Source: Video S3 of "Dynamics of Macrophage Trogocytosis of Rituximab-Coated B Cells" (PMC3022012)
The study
The authors use live microscopy and flow cytometry to study how macrophages interact with B cells coated with the therapeutic anti-CD20 antibody rituximab. The macrophages are RAW264.7 (RAW), a mouse line bearing Fc receptors, which bind antibody; the targets are Ramos, a human Burkitt's lymphoma B cell line.

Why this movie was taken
It is one of several time-lapse films following RAW and Ramos cells together in real time. RAW cells were grown overnight on cover glass; Ramos cells, coated with rituximab carrying Alexa Fluor 488, were laid over them and filmed at 37°C. No inhibitor is mentioned for this movie. Green reports the labelled rituximab, initially on the Ramos cells; RAW cells carry no label of their own that is mentioned. Single panel: green fluorescence over a greyscale transmitted-light image. Ramos cells are about 12 µm across. One frame every 30 s, 59 frames, total 29.5 min; no clock is printed. Red scale bar 10 µm.

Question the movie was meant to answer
How do the coated B cell and the macrophage behave when they are together, and where is the labelled antibody over time?

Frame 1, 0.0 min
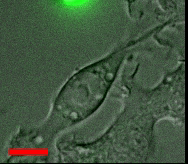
The system pairs a phagocyte with an antibody-coated target. Rituximab binds CD20 on the Ramos B cell and leaves its Fc tails facing outward, where Fc receptors on a RAW macrophage can engage them. In other work, clustering of these receptors triggers Src-family and Syk kinase signalling and actin remodelling. The macrophage may then engulf the whole target, or strip antibody, CD20 and bits of membrane from it while leaving the cell behind (trogocytosis, or "shaving"). Because the fluorophore rides on rituximab, the movie can track where the antibody goes, but it does not by itself report CD20 or B-cell death.

At the start, the two partners are still apart. The central macrophage is spread and spindle-shaped, anchored by tapering extensions that reach toward neighbouring RAW cells. Its nucleus seems to lie mid-body, flanked by round vesicles that are probably endosomes, macropinosomes or lipid droplets. Only the edge of a strongly labelled cell, presumably a Ramos cell, enters the field, roughly 15 µm from this macrophage's nearest margin; the halo around it is mostly out-of-focus light. No macrophage in view carries distinct rituximab signal, so antibody appearing on or inside one later would point to transfer from a target, or to uptake of any shed or free antibody.

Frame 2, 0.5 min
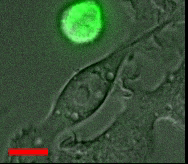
The Ramos cell has been carried into range of the macrophage, most likely passively. In 30 s its near edge advances about 9 µm, leaving roughly 5 µm to the central macrophage. That is fast for a lymphoma cell with no visible leading edge or trailing tail, so it was probably settling or drifting in the medium. Its sharper outline suggests that it also came nearer the focal plane.

Now fully in view, the Ramos cell is round, about 10 µm across, and rituximab covers it without an obvious cap, so Fc tails should be available on whichever side touches first. The mottling across its face could reflect antibody–CD20 clusters or surface folds.

The central macrophage keeps its shape and sends no protrusion toward the target, while membrane folds on neighbouring RAW cells change shape, consistent with ordinary actin-driven ruffling. No contact or antibody transfer is visible yet, so Fc receptor engagement by this target has probably not begun.

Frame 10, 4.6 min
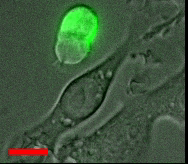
The Ramos cell has polarised before any clear contact with the macrophage, so it is more than a passive target. After drifting back slightly at 1 min, it pushes out a smooth, blunt lobe from about 2 min. By 3 min a waist separates lobe from body, and the cell is now about 14 µm long. Thin, filopodium-like processes come and go at the tip. Cortical actomyosin contraction probably drives cytoplasm into the lobe, as in amoeboid or bleb-based motility.

Rituximab is no longer evenly distributed: it is sparse on the lobe and concentrated on the rear body and the flank nearest the macrophage. Antibody–CD20 complexes may be swept rearward, or the lobe may carry membrane that started with little label. The asymmetry and lack of an obvious second daughter make cytokinesis less likely.

The lobe stops about 2–3 µm short of the central macrophage's visible margin. RAW ruffles keep remodelling, but no macrophage shows distinct rituximab, so antibody transfer is not evident.

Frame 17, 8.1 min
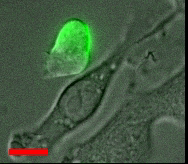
The Ramos cell makes apparent first contact with the macrophage, and it does so through its own movement. Thin processes from its lobe seem to reach the macrophage's margin at about 5.6–6.1 min, and by 8.1 min one corner of the cell body abuts it. Front and rear both advance about 3.5 µm, so the whole cell has moved rather than just stretched. The waist disappears as the front broadens, as expected if cytoplasm flows forward into the lobe under actomyosin contraction. Adhesion or pulling by the processes could also contribute.

Rituximab stays enriched on the rear and macrophage-facing flank, although the boundary with the lobe has softened. Contact is therefore being made near the antibody-poor front, which may offer few Fc tails to begin with.

The macrophage raises no phagocytic cup and carries no distinct rituximab. Its far end retracts or ruffles into a blunt, folded edge from about 7 min, with no clear link to the contact. Touching in projection does not establish Fc receptor engagement.

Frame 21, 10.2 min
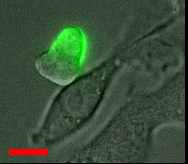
The Ramos cell keeps crawling and now presses a broad, smooth front against the macrophage, turning the corner contact into an apparent interface about 4–5 µm long. Its front and rear both advance about 2 µm. The thin processes disappear as the lobe bulges sideways, and a notch re-forms on the side away from the macrophage. This fits cytoplasm being driven into a blunt, bleb-like front, perhaps partly deflected by the macrophage.

Rituximab stays on the rear and macrophage-facing flank. At the front corner, where it curved round at 8.1 min, the label thins, so the bright flank now ends near the edge of the contact. Rearward flow of antibody–CD20 or expansion of poorly labelled membrane could explain this; stripping is less supported, because no distinct rituximab appears on the macrophage.

The macrophage's far end clearly retracts by roughly 5–6 µm. It pulls in at about 3 µm/min from 8.1 min and slows by 10.2 min, while the cell body becomes more compact. Contact signalling or ordinary motility could be responsible, as retraction began around first contact. No phagocytic cup forms.

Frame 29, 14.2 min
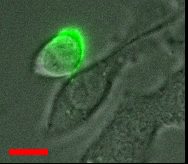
The Ramos cell first spreads along the macrophage, then lets its front go and turns away. A thin, poorly labelled veil, probably actin-rich, fans out from the front at 10.7–11.7 min and slides along the macrophage's margin, lengthening the apparent interface from about 5 to about 7 µm. By 12.7 min that front has peeled off, leaving a corner of the rounded body in contact, and by 13.2 min the veil points away from the macrophage. Such a reversible spread suggests an antibody-poor front that explores the macrophage without being held, as it offers few Fc tails.

The first sign of rituximab moving to the macrophage follows at the remaining contact. From 13.7 min, a labelled spot of roughly 0.5 µm lies just inside the macrophage's apparent margin, and it is still there at 14.2 min. It fits trogocytosis, in which Fc receptors pull off antibody with CD20 and a scrap of membrane. A Ramos process overlapping the margin could look the same, and one spot cannot show whether it has been internalised.

Rituximab meanwhile gathers into a thick rear crescent, consistent with actomyosin-driven capping into a uropod, though a focus shift may sharpen it. A labelled rim now reaches the contact, bringing Fc tails there. The macrophage's far end retracts about 4–5 µm more, without forming a phagocytic cup.

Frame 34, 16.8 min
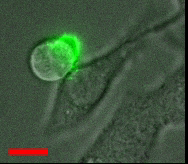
The macrophage now appears to be drawing rituximab off the Ramos cell piece by piece. The single spot of 14.2 min becomes a short streak by 15.3 min, then a cluster of puncta spread over about 2–3 µm just inside the macrophage's margin. Their persistence and growing number strengthen the case for trogocytosis, probably through Fc receptors pinching off antibody–CD20 with membrane. Labelled Ramos processes lying over the margin remain possible, and the puncta stay too close to the contact to show uptake.

The Ramos cell also reorganises. Its thin veil is lost by 15.3 min, replaced by a smooth, rounded, poorly labelled lobe, while the rear draws in about 2 µm. Rituximab is compacted into a cap with a sharp border and slight waist, as expected if rear actomyosin contraction squeezes cytoplasm forward. The cap's edge reaches the contact, supplying dense Fc tails where the puncta appear.

The macrophage still raises no phagocytic cup, so its response looks like local nibbling rather than engulfment.

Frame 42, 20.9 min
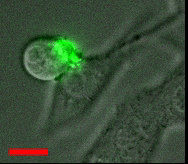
The Ramos cell has turned its rituximab-dense rear onto the macrophage, and the contact is now strongly engaged. The cap shrinks and its far edge moves about 1–1.5 µm toward the contact, while the poorly labelled front extends about 1.5 µm the other way. Rear contraction could do this alone, but traction from Fc receptors gripping the cap would also align the cell.

The change is gradual until 19.3 min. By 20.3 min the smooth cap has become ragged clumps, with dark folds along its macrophage-facing edge. These are probably actin-rich macrophage ruffles working into the cap, although Ramos folds or a small focus shift could contribute. This is the first hint of local membrane remodelling by the macrophage, but not a cup enclosing the target.

The puncta gather near the cap's edge and partly merge with it, so some may still be tethered to the Ramos cell. The macrophage's nuclear region moves about 1.5–2 µm toward the contact. No distinct rituximab appears deeper inside, but the macrophage has slipped out of focus while the Ramos cell stays sharp, so label or membrane movements lower in the macrophage could be missed.

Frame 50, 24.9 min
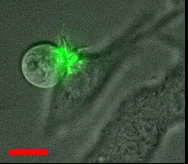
The Ramos cell lets go of its polarity but not of the macrophage: its body rounds while rituximab stays massed at the contact. The waist disappears, the cell becomes about 11 µm across and it shifts roughly 2 µm along the contact. Rounding need not follow any loss of membrane, because in another film of this study a coated Ramos cell with no macrophage in view rounds up within a few minutes, and its label spreads back over the surface. Here the label does not spread, which suggests that Fc receptors, or membrane they have already gripped, pin the cap at the interface.

A clumped lobe of label now reaches about 4 µm over the macrophage, on the far side of the Ramos cell's edge, which fits continued trogocytosis. That edge comes into focus as a dark line between 23.4 and 24.4 min, but it continues past the label and the fluorescence stays strong along it. It therefore marks the cell boundary and does not show that the antibody has split into two pools. The fraction of signal beyond the edge also stays near 60% from 22.4 to 24.9 min, so no net transfer can be measured. A labelled ring about 2 µm wide at 22.4 min could be a ruffle or vesicle; its fate is unclear. The macrophage remains out of focus, so uptake deeper inside is untested.

Thin, faintly labelled spikes grow from the junction from about 23 min, reaching about 5 µm. They are probably macrophage filopodia or ruffle edges, since macrophages holding Ramos cells in another film raise similar spikes and folds. No cup encloses the visible outline of the Ramos cell.

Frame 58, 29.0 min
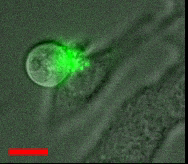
The macrophage and Ramos cell stay locked together, with rituximab still massed across their contact. The label looks broader and more granular by 27–29 min, hiding the Ramos cell's edge, but this need not mean that membranes have fused or overlapped. The edge persists in transmitted light, and total signal jumps by roughly 15% within 30 s at about 26 min, more suddenly than antibody already bound to these cells should change. Focus or illumination is the likelier cause. The fraction of signal beyond the Ramos cell's edge falls only slightly, from about 60% to 55%, so there is no sign of measurable net transfer in this interval.

The spikes shorten and fold into a low, labelled fringe by about 27 min, consistent with actin-rich protrusions collapsing onto the contact. After 27.5 min the Ramos cell shifts about 1 µm toward the macrophage, as Fc receptor–linked traction or renewed Ramos contraction could cause.

The farthest distinct puncta move roughly 1 µm farther over the macrophage. The Ramos cell makes much the same shift, so they may simply have been carried along with the contact; they stay close to it and do not prove internalisation. The Ramos cell remains round and outwardly intact. In the plane in focus the macrophage holds, and probably nibbles at, the antibody cap without engulfing its target.

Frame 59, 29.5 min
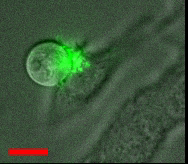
The macrophage still holds the Ramos cell by its rituximab cap, and the system is essentially unchanged in this last half-minute. A narrow dark seam shows again along the Ramos cell's edge. It follows the cell boundary seen in transmitted light, and strong label still lies along it, so it separates the two cells' outlines but does not show that the antibody has been cut into two pools. Membrane bridges may cross it.

At the end of the junction nearest the macrophage's nuclear region, faint label lines a dark spot about 1 µm wide, perhaps a ruffle fold or a pocket between the membranes. A focus change could also reveal it.

The farthest puncta do not advance, and the Ramos cell stays round, about 11 µm across, and outwardly intact. The movie therefore ends with antibody gathered at the contact and clumps lying over the macrophage, which fits trogocytosis. The visible outline of the Ramos cell is not enclosed. Internalisation and the Ramos cell's fate remain unresolved, partly because the macrophage itself is out of focus.

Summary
Rituximab binds CD20 on the Ramos B cell and presents Fc tails that macrophage Fc receptors can grip. The Ramos cell enters evenly labelled and round (0.5 min), then polarises before contact, extending an antibody-poor lobe by about 2–4.6 min. It crawls to the macrophage, apparently touching it by 8.1 min, while the macrophage's far end retracts (8.1–14.2 min). Its antibody-poor front spreads along the macrophage in a thin veil (10.7–11.7 min), then peels away by 12.7 min. Rituximab gathers into a rear crescent by 14.2 min and a compact cap by 16.8 min, probably through actomyosin-driven flow. Labelled puncta appear just inside the macrophage's margin from 13.7 min and multiply by 16.8 min. The cap then turns onto the macrophage and becomes ragged (about 20.3 min). By 24.9 min label lies on both sides of the Ramos cell's edge, the Ramos cell has rounded up, and thin spikes rise from the junction. At 29.5 min the cells remain joined, with rituximab concentrated at the contact and clumps reaching over the macrophage. This pattern fits Fc receptor–driven trogocytosis.

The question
The movie answers partly. Behaviour is clear: the coated Ramos cell polarises, approaches the macrophage, stays attached and remains outwardly intact, and no phagocytic cup encloses its visible outline by 29.5 min. The label's path is also clear in outline: nearly uniform at 0.5 min, rear-enriched at 8.1 min, a crescent at 14.2 min, then concentrated at the junction at 24.9 and 29.5 min, leaving most of the Ramos surface weakly labelled. Transfer to the macrophage is likely from the puncta (13.7–16.8 min) and the clumps beyond the Ramos cell's edge (20.9–29.5 min), but overlapping membranes could mimic it. The dark line through the label is the Ramos cell's edge and does not show that the antibody has separated; the fraction of signal beyond it does not grow after 22.4 min. The macrophage drifts out of focus from about 11 min, so the lack of label deeper inside is weak evidence. Internalisation, CD20 loss, Fc receptor dependence and Ramos survival are not shown, and this is one cell pair. Other films from the study, taken an hour or more after mixing, show label inside macrophages.

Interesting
1. The Ramos cell polarises before visible contact. In another film of the study, a coated Ramos cell with no macrophage in view also extends antibody-poor lobes, gathers label at the rear and rounds up again, so macrophage contact is not needed. Whether rituximab crosslinking or spontaneous motility drives it is unknown. Compare uncoated, Fab-coated and rituximab-coated cells, using myosin II or ROCK inhibitors.

2. The antibody cap forms mostly before the puncta multiply, then ends up facing the macrophage. Capping may concentrate Fc tails and make shaving efficient, while Fc receptors hold or turn the cap. The order is fairly secure; the benefit is speculative. Prior capping is probably not essential, because in another film label gathers at the interface on a Ramos cell that stays round. Block capping or Fc receptors separately and measure transfer and cap orientation in 3D.

3. The Ramos cell rounds up by 24.9 min, yet its label stays at the contact, whereas label spreads back when the lone cell rounds. Fc receptor tethering may pin the cap there. Spikes emerge from the same junction at about 23 min and fold down by 27 min; they are probably macrophage ruffles or filopodia, as seen in another film. Confidence is moderate for the events and low for the causes. Label each membrane and actin separately, block Fc receptors after capture to see whether the cap disperses, and add a viability dye.

